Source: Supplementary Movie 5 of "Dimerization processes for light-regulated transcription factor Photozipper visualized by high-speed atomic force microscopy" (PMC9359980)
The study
The authors image single molecules of Photozipper (PZ), a blue-light-responsive transcription factor made from a shortened, modified aureochrome-1 of the alga Vaucheria frigida. PZ has a light-sensing LOV domain and a DNA-binding bZIP domain joined by a linker. They compare its molecular state, shape and behaviour in dark and light.

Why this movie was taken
It is the dark-condition recording used to track individual molecules. Purified wild-type PZ (13 nM for this analysis) lies on freshly cleaved mica in buffer at room temperature; there are no cells and no DNA. Preparation was under dim red light, and the cantilever was read with a 980 nm infrared laser to avoid exciting PZ. There is no fluorescent marker: colour shows surface height, brighter being higher. Single panel, 150 × 150 nm, 200 × 200 pixels, 0.5 s per frame, played at 5× speed; no clock or scale bar is visible in the frames supplied.

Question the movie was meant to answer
How do individual PZ molecules behave on the mica surface over time in the dark?

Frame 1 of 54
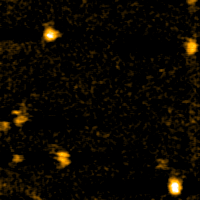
Photozipper is a light-gated DNA-binding protein, and here single molecules rest on mica without DNA. Its LOV domain holds a flavin (FMN). In aureochrome work, blue light bonds this flavin to a nearby cysteine, and the resulting structural change frees the bZIP region, which is thought to be masked by LOV in the dark. Two molecules can then pair and grip DNA more tightly, so dark PZ in solution is mostly monomeric. With the flavin unexcited, this recording asks whether molecules stay single, move, change shape, or meet and separate on the surface.

At the start the molecules are sparse: roughly eight or nine raised particles, most about 7–13 nm across (widened by the tip), separated by bare mica. They differ in height. The tallest, at the lower right and upper left, are compact and probably expose a folded LOV domain; a dimer or small aggregate is also possible. Lower ones at the left are ragged or split into horizontal bands, which suggests they shifted or flexed while the tip scanned across them. The faint patch beside the tallest particle could be a weakly held molecule or a flexible bZIP/linker portion. One frame cannot separate these readings, or monomers from dimers.

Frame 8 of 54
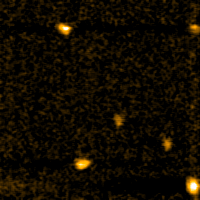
The dark-state molecules fall into two mobility classes: a few tall, strongly adsorbed ones and several low ones that slide quickly over the mica. The three most persistent, at the upper left, lower left and lower right, end about 11–14 nm further right. Most of that shift came together over about a second, so it is probably stage drift; the upper-left molecule also wandered back and forth independently.

The low molecules smear, streak and relocate by tens of nanometres between scans, as expected if loosely bound protein diffuses faster than the tip can image it. Their identities are often uncertain, and the drop to about six particles could reflect desorption or movement out of view.

The faint patch beside the tallest particle now seems more likely a separate molecule than its linker: it came within about 12 nm, then a similar particle appeared nearly 40 nm away. Another low particle briefly neighboured the lower-left molecule, then was no longer distinguishable; contact without lasting pairing, merging or departure all remain possible.

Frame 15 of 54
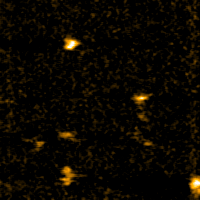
Dark-state Photozipper molecules keep meeting and parting on the mica without a lasting pair being seen, and attachment strength is not fixed. The lower-left molecule, which I counted as strongly adsorbed, became mobile: it was briefly two touching lobes about 9 nm apart, then half a second later two particles lay about 16 nm apart and lower on the field. That fits a brief encounter better than two domains of one molecule, though identities are uncertain. It now looks low and split again, either two lobes or one molecule moving during the scan.

Two particles at the right also came close, then separated to about 27 nm; the lower one is now fragmented, probably by rapid motion. The upper-left molecule shifted about 12 nm over roughly 1.5–2 s, briefly turning low and ragged, then stayed near its new site. The lower-right molecule barely moved, so drift does not explain this; thermal hopping or a push from the tip could. Low molecules also appeared at the left, by lateral entry or adsorption.

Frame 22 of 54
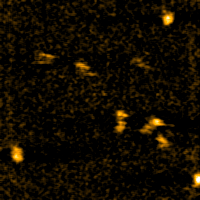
Photozipper is now showing transient association even in the dark: low, mobile molecules appear to join into taller, steadier particles that can come apart again. At the right, two touching low molecules were replaced within half a second by one taller, compact particle. It stayed near that site for about another 1.5 s and now looks drawn out into lobes about 8 nm apart, while a third molecule that came in from the right sits beside it. At the lower left, several low particles gave way to one compact particle, though the join itself was not caught.

The upper-left particle, tall and compact until half a second ago, is the clearest candidate for a separation. Two low, streaked molecules now flank its former site, about 27 nm apart. This suggests it was a dimer, but the two together show less than half its bulk, so fast motion hid part of them or departure plus two arrivals occurred; the tip may also have helped. My earlier reading of tall particles as strongly adsorbed molecules therefore needs correcting: some are probably dimers, steadier perhaps because they touch more mica. The tall upper-right particle entered from the top edge.

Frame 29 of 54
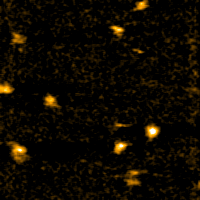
Photozipper keeps switching forms in the dark, and this interval offers one more possible separation but no proven join. Between 1 and 1.5 s in, the upper-right particle, tall for several scans, was replaced within one scan by two low, ragged molecules roughly 22 nm apart. That repeats the upper-left event and strengthens the idea that some tall particles are dimers, although departure plus two arrivals still fits. The upper-left pair may have briefly re-formed: one compact particle was followed by lobes about 11 nm apart, then scattered low molecules whose identities I cannot follow.

At the right, the particle I described as drawn into lobes did not come apart. It stayed within a few nanometres with a low molecule touching it, then lengthened as a single body and finally became one of the tallest, most compact in view. Because it was already this tall and bulky while the neighbour was still distinct beside it, the neighbour more likely slipped away than joined; a low streak about 25 nm off may be it. The lower-left particle, compact for about 2 s, is now lower and ragged, perhaps loosening. More low molecules are visible, consistent with dissociation plus new arrivals.

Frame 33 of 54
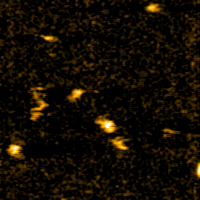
Dark-state Photozipper shows that a tall particle can hold one site for seconds before it loosens. The right-hand particle, within a few nanometres of the same place for about 7 s and compact for most of the last 2 s, stretched into two raised lobes about 7 nm apart, and half a second later was gone, leaving only a faint low molecule nearby. That order suggests a dimer opening and separating, although the partners were not followed. The new tall particle about 35 nm away, toward the centre, could be a relocated product or a fresh association of low molecules already there.

The lower-left particle became compact again and stayed tall while shifting and changing outline, so my "loosening" reading was premature; it probably only flexed or reoriented.

At the left, a zigzag about 25 nm long is probably one weakly held molecule jumping sideways during the roughly 0.1 s it took to scan, perhaps carried by the tip. The thin, roughly 30 nm strand that briefly touched the right-hand particle was probably similar motion; it seems too long for one linker.

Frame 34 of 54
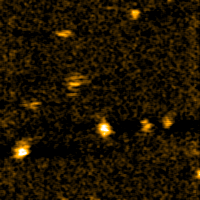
Photozipper's two surface behaviours separate clearly in this half-second: the tallest particles hold on while the low ones hop. The central particle moved only about 3 nm and drew in its ragged shoulder, becoming compact, probably by refolding or reorienting on the mica. Its low neighbour, about 17 nm away, vanished from that site as a small two-lobed particle appeared roughly 24 nm off. That suggests a near-encounter that ended without pairing, though the neighbour could instead have joined the central particle or desorbed.

The left-centre molecule, compact before, is now low and split into bands that the tip crossed in only tens of milliseconds. It probably loosened and began jumping, since no second molecule is clearly resolved. Only a short streak remains where the zigzag was, supporting one moving molecule over an extended chain.

The two upper molecules moved 11–14 nm in opposite directions, which stage drift cannot explain; diffusion, perhaps tip-assisted, can.

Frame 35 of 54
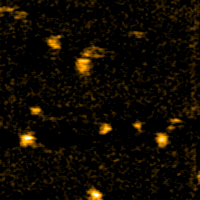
Dark-state Photozipper's height and grip now come apart. The central particle stayed within about 1 nm of its site yet became lower and smaller, so it may have lost a partner, or flattened or reoriented; no departing partner can be followed. The lower-left particle stayed tall but moved about 10 nm, so my split between tall particles that hold on and low ones that hop was too simple.

The banded left-centre molecule has probably settled about 14 nm away as a fuller particle, with a low, ragged molecule touching it. Either a second molecule hidden in those bands has emerged or a newcomer has arrived, making this a contact rather than a proven dimer. The zigzagging molecule at the left also became compact about 5 nm away, supporting brief immobilisation of one mobile molecule.

At the right, a taller particle appeared beside low fragments, through relocation, association or fresh adsorption. Another tall one at the bottom edge probably slid into view.

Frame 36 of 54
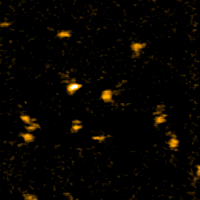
Dark-state Photozipper reshuffles here on a scale that half a second per scan cannot follow. The touching pair at left-centre is gone. Two particles now lie below its site: one about 18 nm away, clearly the tallest in view, and a lower compact one roughly 26 nm from it. Either the pair closed into the tall particle, probably a dimer, while the central molecule hopped about 24 nm to become the compact one, or the pair separated and one partner stood up. I favour association, but it was not caught.

The lower-left particle stayed within about 2 nm yet lost height as a ragged lobe appeared some 8 nm away. A dimer may be opening, although the formerly zigzagging molecule could have moved in, and a change in height scaling may exaggerate the loss.

The low upper-right molecule became fuller about 10 nm away, probably held more firmly, while the upper-left one flattened into a streak. The tall bottom-edge particle is gone, probably out of view. Movements in differing directions argue against drift.

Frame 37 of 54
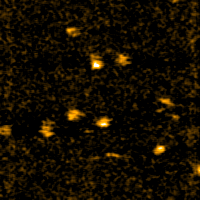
Dark-state Photozipper keeps changing sites in this half-second: molecules loosen at the lower left and right, while others stay or become tall. Last scan's tallest particle left its site, and a similarly compact, tall one now lies about 24 nm away. Either the probable dimer hopped as a unit, or it broke up and the central molecule, which also left, moved about 25 nm to become the new particle. Since the lower molecule beside it could be the upper-right one relocated by some 14 nm, the two could also have merged. A tall state lasting one scan at one site weakens my case for association there.

The lower-left cluster has emptied, and two ragged particles now lie about 31 nm apart on either side of it. This fits the opening I suspected, although arrivals could explain it too. At the right, one molecule broke into low fragments, probably through rapid motion, while its neighbour stayed compact and moved about 12 nm. Stronger background grain suggests a changed height scale, so the brighter lower-central particle need not be a new dimer.

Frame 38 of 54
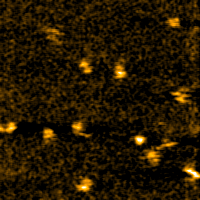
Dark-state Photozipper gains and loses height here without any visible merger, so tall particles need not all be dimers. The tallest upper-central particle moved about 9 nm and became two low lobes roughly 5 nm apart, while its neighbour moved a similar distance and became the taller one. They ended farther apart, about 26 nm instead of 20 nm. Each probably reoriented or refolded independently; a partner passing between them is possible but was not seen.

The lower-central particle left its site, and a compact one now stands about 30 nm away. The compact right-hand molecule, only about 17 nm off, is the nearer source, though a long hop by the lower-central one or an association cannot be excluded. Beside it, a ragged molecule and a streak suggest continued fast motion.

The left-centre molecule trails a thin, roughly 10 nm strand, short enough for an extended bZIP/linker, though lateral jumping would look alike. New molecules at the upper right and bottom show that lateral entry or adsorption keeps supplying the surface. The elongated tall particle at the right edge is probably not new: a particle has sat there, partly out of view, for several seconds and is now moving back in.

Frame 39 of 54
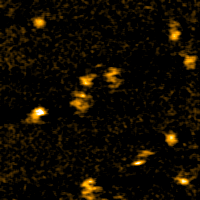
Dark-state Photozipper probably makes a new contact at the left this time. Two low-to-medium particles there, about 30 nm apart, give way to one, now the tallest in view, with a low shoulder. It stands about 17 nm from one former site and 25 nm from the other, so a dimer is plausible, but the meeting was not caught. One partner could instead have left, while the other stood up on its bZIP/linker.

The strand on the left-centre molecule did not persist. A loose, patchy body about 16–18 nm across now lies some 17 nm away, either one molecule unfolding or jumping under the tip, or two touching.

The upper-central neighbours show height reversing: the taller has become low and ragged, while the two-lobed one has drawn together, supporting independent flexing or motion. At the lower right, the former tallest particle may now be a sliver scanned for only 10–15 ms, as if it jumped mid-scan. The upper-left streak probably settled as a compact particle about 14 nm away.

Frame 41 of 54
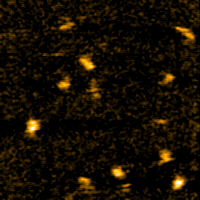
Dark-state Photozipper probably makes and breaks a contact within one second here. Three loose particles near the centre become two taller, fuller ones about 15 nm apart half a second later, then three separate ones again, about 20–23 nm from each other. Brief dimerisation followed by dissociation fits this order, but one molecule could have left and another arrived, and identities were not followed.

The left particle supports a longer-lived association: its shoulder was drawn in and it stayed tall through the interval while moving roughly 11 nm, although a single molecule that refolded would look similar. The lower-right particle likewise pulled in its ragged arms and stayed tall, with no partner seen joining, so reorientation is equally possible. A low molecule near the bottom grew fuller within about 3 nm of its site, probably by settling.

At the upper right, two molecules turned into low fragments; an arc about 17 nm long there now is probably one molecule sliding during the roughly 40 ms it was scanned.

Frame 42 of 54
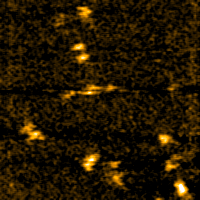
Dark-state Photozipper's left-hand association loosens. The particle that stayed tall over the last scans now has two offset lobes about 7 nm apart, within a few nanometres of its old site. A dimer may be opening, or one molecule may be extending on its linker; the partners have not separated, so dissociation is not shown.

Near the bottom, the tall state changes place. One compact molecule becomes low and ragged within about 4 nm, while a tall, double-peaked body stands about 14 nm from where a low one lay. Two molecules probably meet there, although one that hopped and reoriented would fit.

Two of the central molecules give way to flat streaks spanning about 40 nm, scanned in roughly 30 ms, probably sliding along the mica. Their upper neighbour is replaced by two small bodies 8 nm apart: a pair, or one molecule that jumped mid-scan. At the right, a low streak probably settled as a fuller molecule about 13 nm away. The lower-right particle alone stays tallest, moving about 4 nm.

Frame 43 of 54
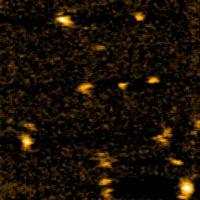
Dark-state Photozipper's left-hand association probably comes apart here. The two lobes, about 7 nm apart last scan, are now a tall compact body and a low, banded one some 12 nm away with a clear gap between them. This strengthens the opening-dimer reading, although one molecule on a stretched linker could span that distance. The remaining body is still tall, so height alone does not mark the dimer.

Near the bottom, the double-peaked body lasted one scan. Three low, ragged bodies now lie in a column nearby, so any meeting there was brief, or it was one molecule hopping.

At the upper left, a faint molecule became tall within about 3 nm as its neighbour, roughly 19 nm away, vanished. They may have paired, but the neighbour could have left and the faint one stood up.

The central streaks gave way to separate, fuller molecules, supporting sliding followed by settling. The lower-right particle stays tallest, moving about 4 nm.

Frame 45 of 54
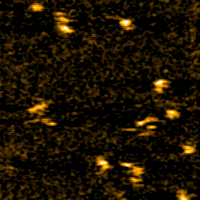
Dark-state Photozipper's left-hand partners separate and probably meet again. The low body and the compact one moved from about 12 to 24 nm apart in half a second, too far for a stretched linker to be likely, so this favours two molecules. The compact site then emptied, and two ragged bodies now lie about 12 nm apart further up. The same pair may have returned, though exchange with newcomers is possible.

At the upper left, the particle I suspected had formed by pairing stayed compact for about half a second, then broke into bands about 5–7 nm apart. A dimer may be opening, or one molecule jumping during its roughly 60 ms scan; a separate molecule slid in from the top edge nearby.

The lower-right particle lengthened without a visible partner joining, then moved about 11 nm to the bottom edge, probably reorienting as its grip loosened. Right of centre, streaks spanning about 33 nm suggest one or two molecules sliding. Stronger grain suggests the height scale changed, so brighter molecules need not be new dimers.

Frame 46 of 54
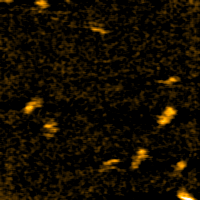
Dark-state Photozipper probably forms a new contact at the right while the left-hand pair separates again. The compact right-hand molecule keeps its site within about 3 nm but now has a second lobe about 8–9 nm away, and the neighbouring streaks are gone. One sliding molecule probably moved about 15 nm and docked beside it. The slider could instead have left while the resident stretched on its linker; touching lobes do not prove a dimer.

At the left, the two ragged bodies move from about 12 to 22 nm apart, so the re-meeting I suggested lasted no more than a scan or so and did not hold them together.

The banded upper-left particle has left its site, but two products cannot be identified, so its suspected opening stays unproven. Near the top, only a low streak remains, probably one of the neighbours sliding. The bottom-edge particle stays within about 2 nm and is tallest; rescaling to it may exaggerate the dimming elsewhere.

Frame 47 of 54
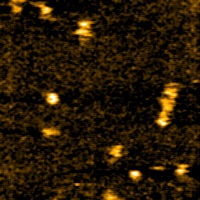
Dark-state Photozipper probably draws a third molecule to the right-hand contact. The low molecule above the touching pair left its site, and a continuous column about 32 nm long now has three thick parts, roughly 9–13 nm apart. The lowest part lies within 2 nm of an old lobe, and the top one about 10 nm from the newcomer's former site. Three molecules in a row fit best, but one sliding down with the tip during the roughly 0.1 s scan could stretch the column, and crowding need not mean specific binding.

At the left, one ragged partner probably hopped about 18 nm and became tall and compact, while the other stayed within about 3 nm. They remain about 25 nm apart, so compaction again needs no visible merger. Near the bottom, an elongated molecule probably did the same, about 13 nm away, and the streaked one settled into a fuller body.

The tall bottom-edge particle has gone, probably out of view; rescaling without it may explain the general brightening.

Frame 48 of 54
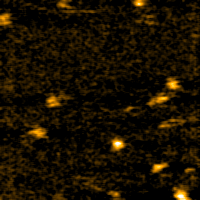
Dark-state Photozipper's right-hand cluster falls apart within half a second. The continuous column gives way to three separate bodies, about 16 and 20 nm apart and each roughly 6–8 nm from one of its parts. That favours three crowded molecules over one dragged by the tip, and suggests weak contacts. The lowest is now thin, split strands, probably one molecule sliding, so exact identities remain uncertain.

At the left, the compact molecule stays within about 3 nm but becomes low and ragged, while its former partner moves about 9 nm. With some 26 nm still between them, this is loosening or reorientation without visible unbinding. The lower-central molecule does the reverse, becoming tall and compact about 6 nm away. Its compact neighbour has vanished, so pairing is possible, but that neighbour would have had to hop about 26 nm.

A tall particle is back at the bottom edge, perhaps the one that left view, or the right-hand molecule after a 19 nm hop.

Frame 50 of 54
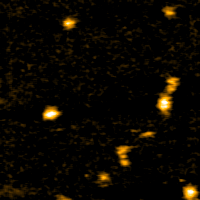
Dark-state Photozipper gives its most convincing left-hand association so far. The two low molecules, about 26 nm apart, came within roughly 20 nm after half a second. One tall, broad particle then replaced both, about 4 nm from one partner's last site. Because the background grain dimmed while this particle brightened, its height gain is probably real. A dimer fits best, though one partner could have desorbed or hopped away while the other reoriented.

At the right, the dispersed molecules drew back into a touching column within a scan, so the earlier break-up was not final. The column now has a taller, double-peaked body within about 2 nm of the middle molecule's site and a banded one above. The lower two may have joined, but the low streak about 15 nm from the lowest site could be that molecule leaving.

The lower-central molecule lost height and became banded about 7–10 nm away, probably loosening and jumping under the tip. The lower-right particle stayed tall while moving several nanometres.

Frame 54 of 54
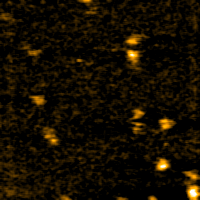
Dark-state Photozipper gives its clearest separation at the left. The tall particle became two touching lobes about 10 nm apart within half a second, then a banded pair, then separate molecules about 16 and finally 29 nm apart. Together the lobes and the first separated molecules keep about two thirds or more of the tall particle's bulk, close to that of the two molecules it replaced. This gradual order strongly favours an opening dimer, probably one that was weakly held.

At the right, the upper column molecule drifted off while the tall body stayed within about 1 nm for a second, so its height did not depend on that neighbour. It then moved about 10 nm, and is now lower about 7 nm further on; it may have lost a partner to the low bodies beside it, or reoriented. The departing molecule and the upper-right one probably met, ending about 10 nm apart, still distinct.

A ragged lower-central molecule hopped about 15 nm and became tall without a visible merger. Over the recording, low molecules shift by about 12 nm per scan and touch briefly, whereas tall particles shift by about 4 nm and some persist for seconds; height alone does not identify dimers.

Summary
Photozipper couples a flavin-containing LOV light sensor to a DNA-gripping bZIP region. In solution it is monomeric in the dark, and blue light favours dimers that bind DNA more tightly (PMC8184817). Here low, ragged dark molecules diffuse over mica, shifting by about 12 nm per scan, while tall, compact particles shift by about 4 nm. At 0 s about eight or nine particles were sparse, some tall and compact. Several tall ones lasted: about 10 s at the upper left, 7 s at the right (8.5–15.5 s) and 9 s at the lower left, and the one at the lower right probably stayed in or at the edge of view almost throughout. Probable dissociations appeared by 10.5 s at the upper left, at 12 s at the upper right and at 15.5–16 s at the right. At 16 s one molecule at the left probably jumped sideways during its scan; it was compact by 17 s. From 18 s onward, tall particles became low, and low ones tall, without visible merging. Contacts formed and broke repeatedly: at the left around 19–22.5 s, in a right-hand cluster at 23–24.5 s, and again at the left, where a tall particle at 24.5 s opened into molecules 29 nm apart by 26.5 s. Particles detected per scan rose from about six in the first 10 s to about ten or more later, so arrivals exceeded losses, by adsorption or lateral entry.

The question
In the dark, individual Photozipper molecules mostly wander over the mica by several to tens of nanometres per scan, alternate between compact and ragged forms, and make mostly brief contacts. A minority are tall, steadier particles that persist for 7–10 s or longer; these may be dimers, small aggregates or firmly held molecules. The movie answers partly. Movement in differing directions (frames 34 and 36) rules out drift alone, and frames 50–54 show the best separation. Frames 38, 47 and 54 show tall states without visible merging, so height cannot count dimers. Half-second scans lose identities during long hops, and step sizes from nearest matches are probably too small for the fastest molecules. The tip may push molecules: in other HS-AFM work, scanning disrupts weak and even strong binding (PMC7496922). This movie alone cannot show what light changes; in the companion light recording the few molecules in view are steadier, typically shifting about 2 nm or less per scan. Without DNA, relevance to function stays open.

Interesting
1. Single particles switch height without a visible partner (frames 38, 47, 54). The LOV domain may stand up, lie down or fold against bZIP; I am moderately sure the switching is real, but unsure of its cause. Fixed height scaling, volume measurements and isolated LOV or linker-shortened variants would test this.

2. Dark molecules associate weakly and repeatedly, most clearly at the left (frames 50–54), where bulk is roughly shared between the tall particle and its two products. Mutant studies propose that the LOV domain shifts between closed and open forms, with light moving the balance (PMC8184817), so leaky contacts could prime dimerisation. I am fairly confident of contact and separation, but not of specific binding. Contact lifetimes could be compared with simulated random encounters, a zipper-disrupted mutant, and the same protein under blue light.

3. Molecules move in bouts, jumping and then holding still (frames 33–35 and 45–46). The basic bZIP region may grip negatively charged mica intermittently, perhaps resembling loose sliding on DNA. I am confident of the bouts, but the mechanism is a guess. Varying salt, tapping force and scan rate, or neutralising basic residues, would separate charge from tip effects.

